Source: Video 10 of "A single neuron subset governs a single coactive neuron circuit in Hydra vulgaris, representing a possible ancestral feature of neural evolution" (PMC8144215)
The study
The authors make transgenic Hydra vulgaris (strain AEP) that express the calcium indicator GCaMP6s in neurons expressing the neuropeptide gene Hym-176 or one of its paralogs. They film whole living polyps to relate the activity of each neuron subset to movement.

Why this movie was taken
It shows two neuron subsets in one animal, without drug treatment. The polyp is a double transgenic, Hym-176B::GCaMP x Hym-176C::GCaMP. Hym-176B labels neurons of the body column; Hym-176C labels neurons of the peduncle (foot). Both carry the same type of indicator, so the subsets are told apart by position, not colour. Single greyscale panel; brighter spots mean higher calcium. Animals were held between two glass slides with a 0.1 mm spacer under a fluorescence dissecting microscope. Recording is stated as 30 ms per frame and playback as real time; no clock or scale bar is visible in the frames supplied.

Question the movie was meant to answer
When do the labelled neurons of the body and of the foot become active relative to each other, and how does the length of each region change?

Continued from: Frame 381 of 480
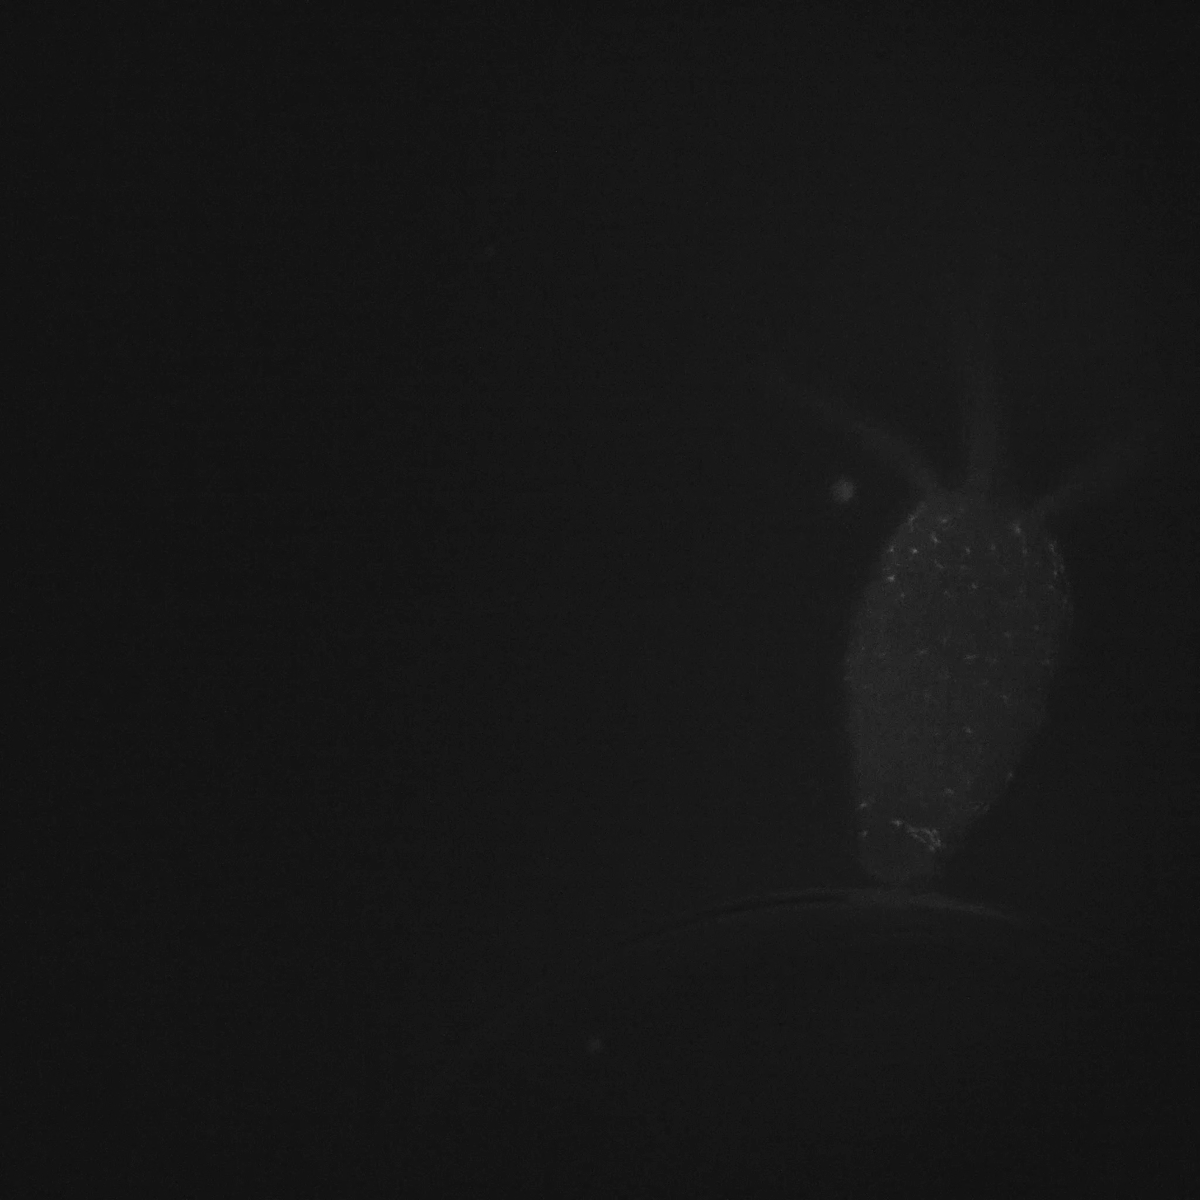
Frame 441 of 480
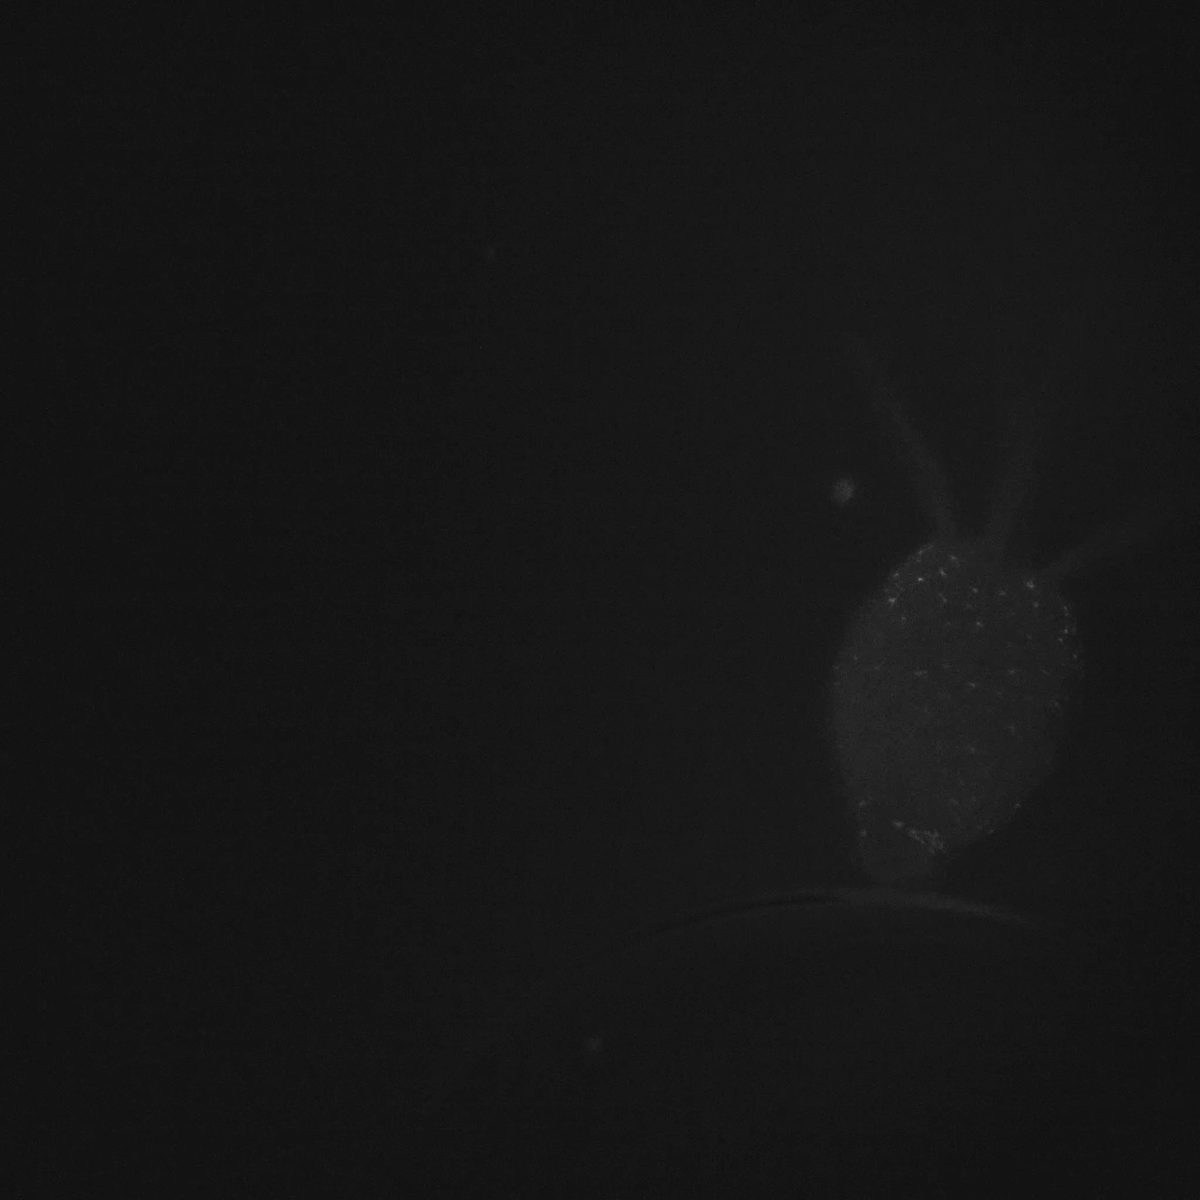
The third contraction pulse does follow the Hym-176B burst, which supports the earlier reading that the neurons fired just before the muscle pulled. The tracked upper-body cell comes about 7% closer to the foot, roughly half of it in the first 0.3 s, and stops after about 0.9 s. The head is drawn down further, so head-to-foot length falls by about 14%, while the column swells by about a tenth into a near-ovoid as longitudinal muscle displaces gut fluid. The tentacles stay extended and are swept upward, probably trailing passively behind the descending head.

The column then holds its short shape for the remaining 0.9 s. Points in the mid and lower column fade while upper-column cells stay bright, so calcium is probably clearing unevenly, although residual firing near the head is possible. The Hym-176C neurons hold their peak briefly and then fade by about a quarter, without another clear rise, so both regions fall quiet together between pulses. Their cluster keeps its distance from the base, so the peduncle again shows no clear shortening.

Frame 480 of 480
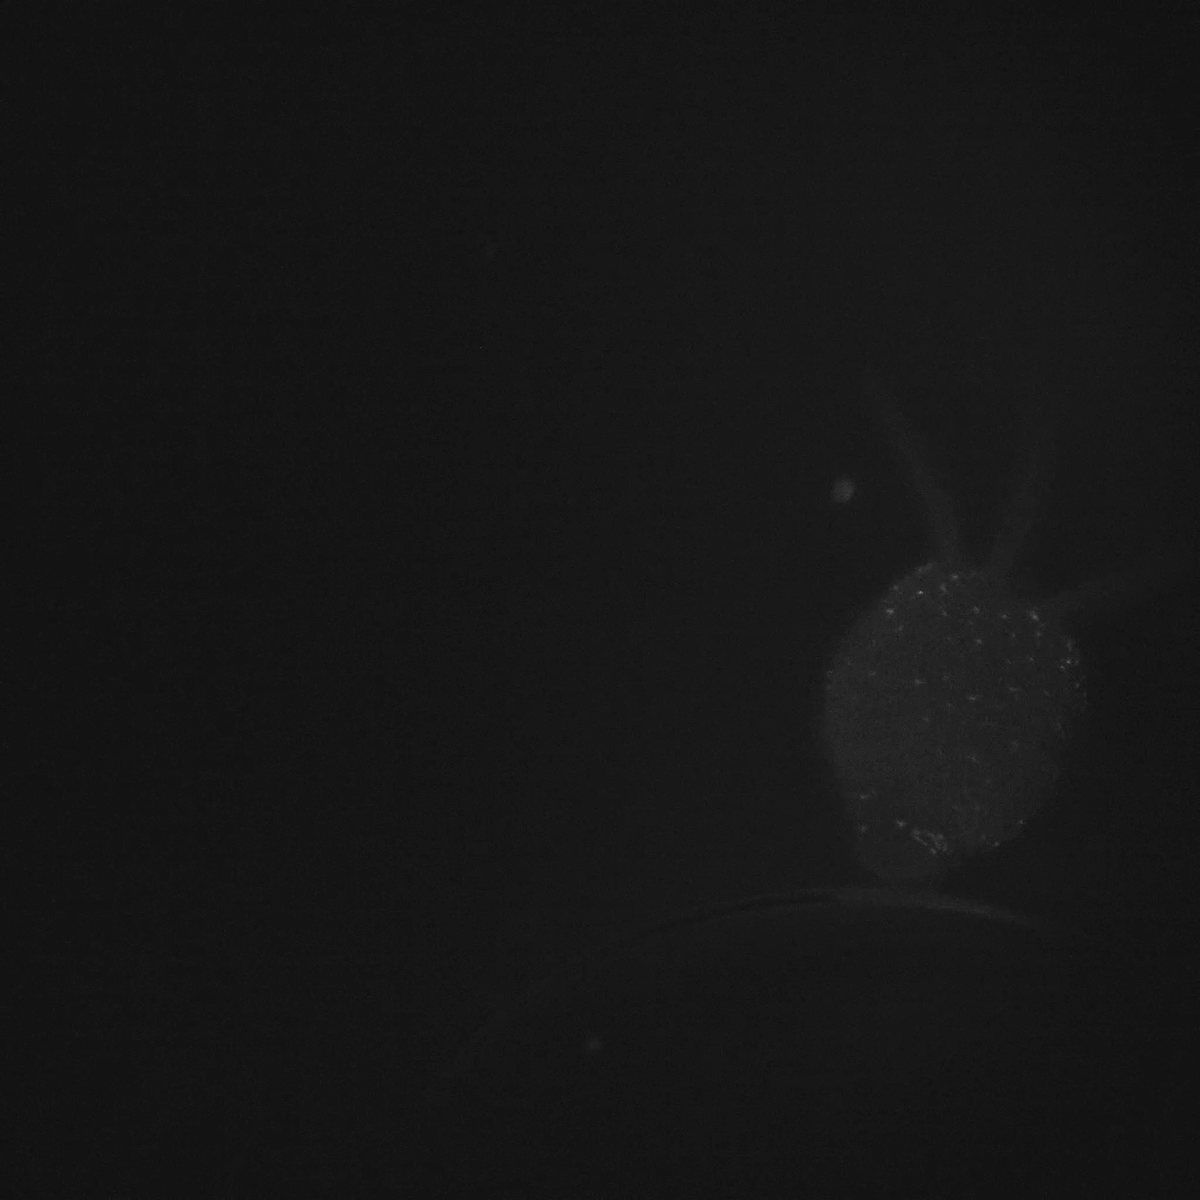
The body-column and peduncle neurons fire together again, and a fourth, smaller contraction pulse follows. Within about 0.2 s, Hym-176B cells brighten from below the head down through the mid-column, and Hym-176C cells and points around the lower flanks brighten with them. The head has barely moved by then, so this is a new calcium rise and not cells crowding together. Over the next 0.4 s or so the polyp shortens by about 4% and widens by about 3%, then nearly holds while the column and foot signals ease only slightly. The small gain suggests that longitudinal muscle is near its limit against the gut fluid.

Peduncle cells keep their distance from the base, though this tracks only tissue below the cluster.

Overall, the first peduncle rise came with about 10% shortening of the column and no detectable column-neuron burst; later both subsets brightened together around four sharp pulses that shortened mainly the body column. This timing supports a shared contraction-burst drive, the circuit to which Hym-176C peduncle neurons belong in other work (PMC11452936), but cannot show which labelled neurons cause shortening.

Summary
Hydra shortens when ectodermal longitudinal muscle pulls against fluid in the gut, so the column thickens as it shortens. A diffuse nerve net coordinates this, and in other work contraction-burst neurons, including Hym-176C peduncle neurons (PMC11452936), fire synchronously during it. At the start the polyp was long and its labelled neurons looked quiet. Peduncle Hym-176C neurons lit within about 0.2 s, and the column began to shorten almost at once, by about 10% in the first 1.1 s. Shortening then slowed and stopped by about 5 s, while the column swung and the foot signal faded. No Hym-176B burst was detectable in this phase. A few cells below the head, probably Hym-176B neurons, came gradually into view from about 3 s, largely as the upper body moved into better light.

Sharp contraction began near 5.9 s, as both regions brightened. Further pulses began near 8.9, 11.2 and 13.2 s, with slow creep or pauses between them, and Hym-176B recruitment became visible farther down the column. By 14.4 s the polyp was nearly ovoid, roughly 30% of its starting length and three times as wide. The foot neurons stayed in place. The pattern fits a shared drive on both subsets, producing pulses whose shortening adds up because the column barely re-extends between them.

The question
The movie answers this largely. Peduncle neurons rose five times, near 0.1, 5.9, 8.9, 11.2 and 13.2 s, and each rise came with or just before body shortening. The first rise came without detectable column activity (frames 1–38), although the upper column was dim then. From about frame 199 both subsets brightened together, within about 0.3 s at the first sharp pulse and 0.1–0.2 s at the later ones (frames 305, 381, 480), and I cannot rank their onsets securely. Before the third and fourth sharp pulses the neurons brightened while the wall had hardly moved, so activity probably precedes shortening.

The column accounts for nearly all the shortening. The foot cluster keeps its distance from the base to within several percent, apart from about a 10% approach of its uppermost flank cells in the first second, which could be slight shortening or tilting. Tissue above the cluster was not measured separately. Slow GCaMP6s decay hides individual spikes, and timing alone does not establish cause.

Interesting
The column shortened by about a quarter along its axis in the first 4.5 s with only the foot neurons visibly active. Shortening was fastest just after the foot rise and died away as the foot signal faded. The peduncle neurons, unlabelled contraction-burst neurons, or column neurons too dim to see could drive it. I am fairly sure the shortening is real, because it begins while the column straightens, and unsure of the driver. Imaging calcium in ectodermal muscle alongside these neurons, with even illumination, would test it.

Mid- and lower-column cells faded between pulses while upper-column cells stayed bright (frames 321–441). Residual firing near the head, or higher indicator expression there, could explain this. I am moderately sure of the pattern and unsure of the cause. Single-cell traces normalised to baseline, or a voltage indicator, would separate these explanations.

Foot neurons lit repeatedly with little visible peduncle shortening. Their output may stiffen or anchor the foot, or the foot may already be short. I am fairly sure for the tissue below the cluster. Optogenetic activation or ablation of Hym-176C neurons, with landmarks tracked along the whole peduncle, would test this.

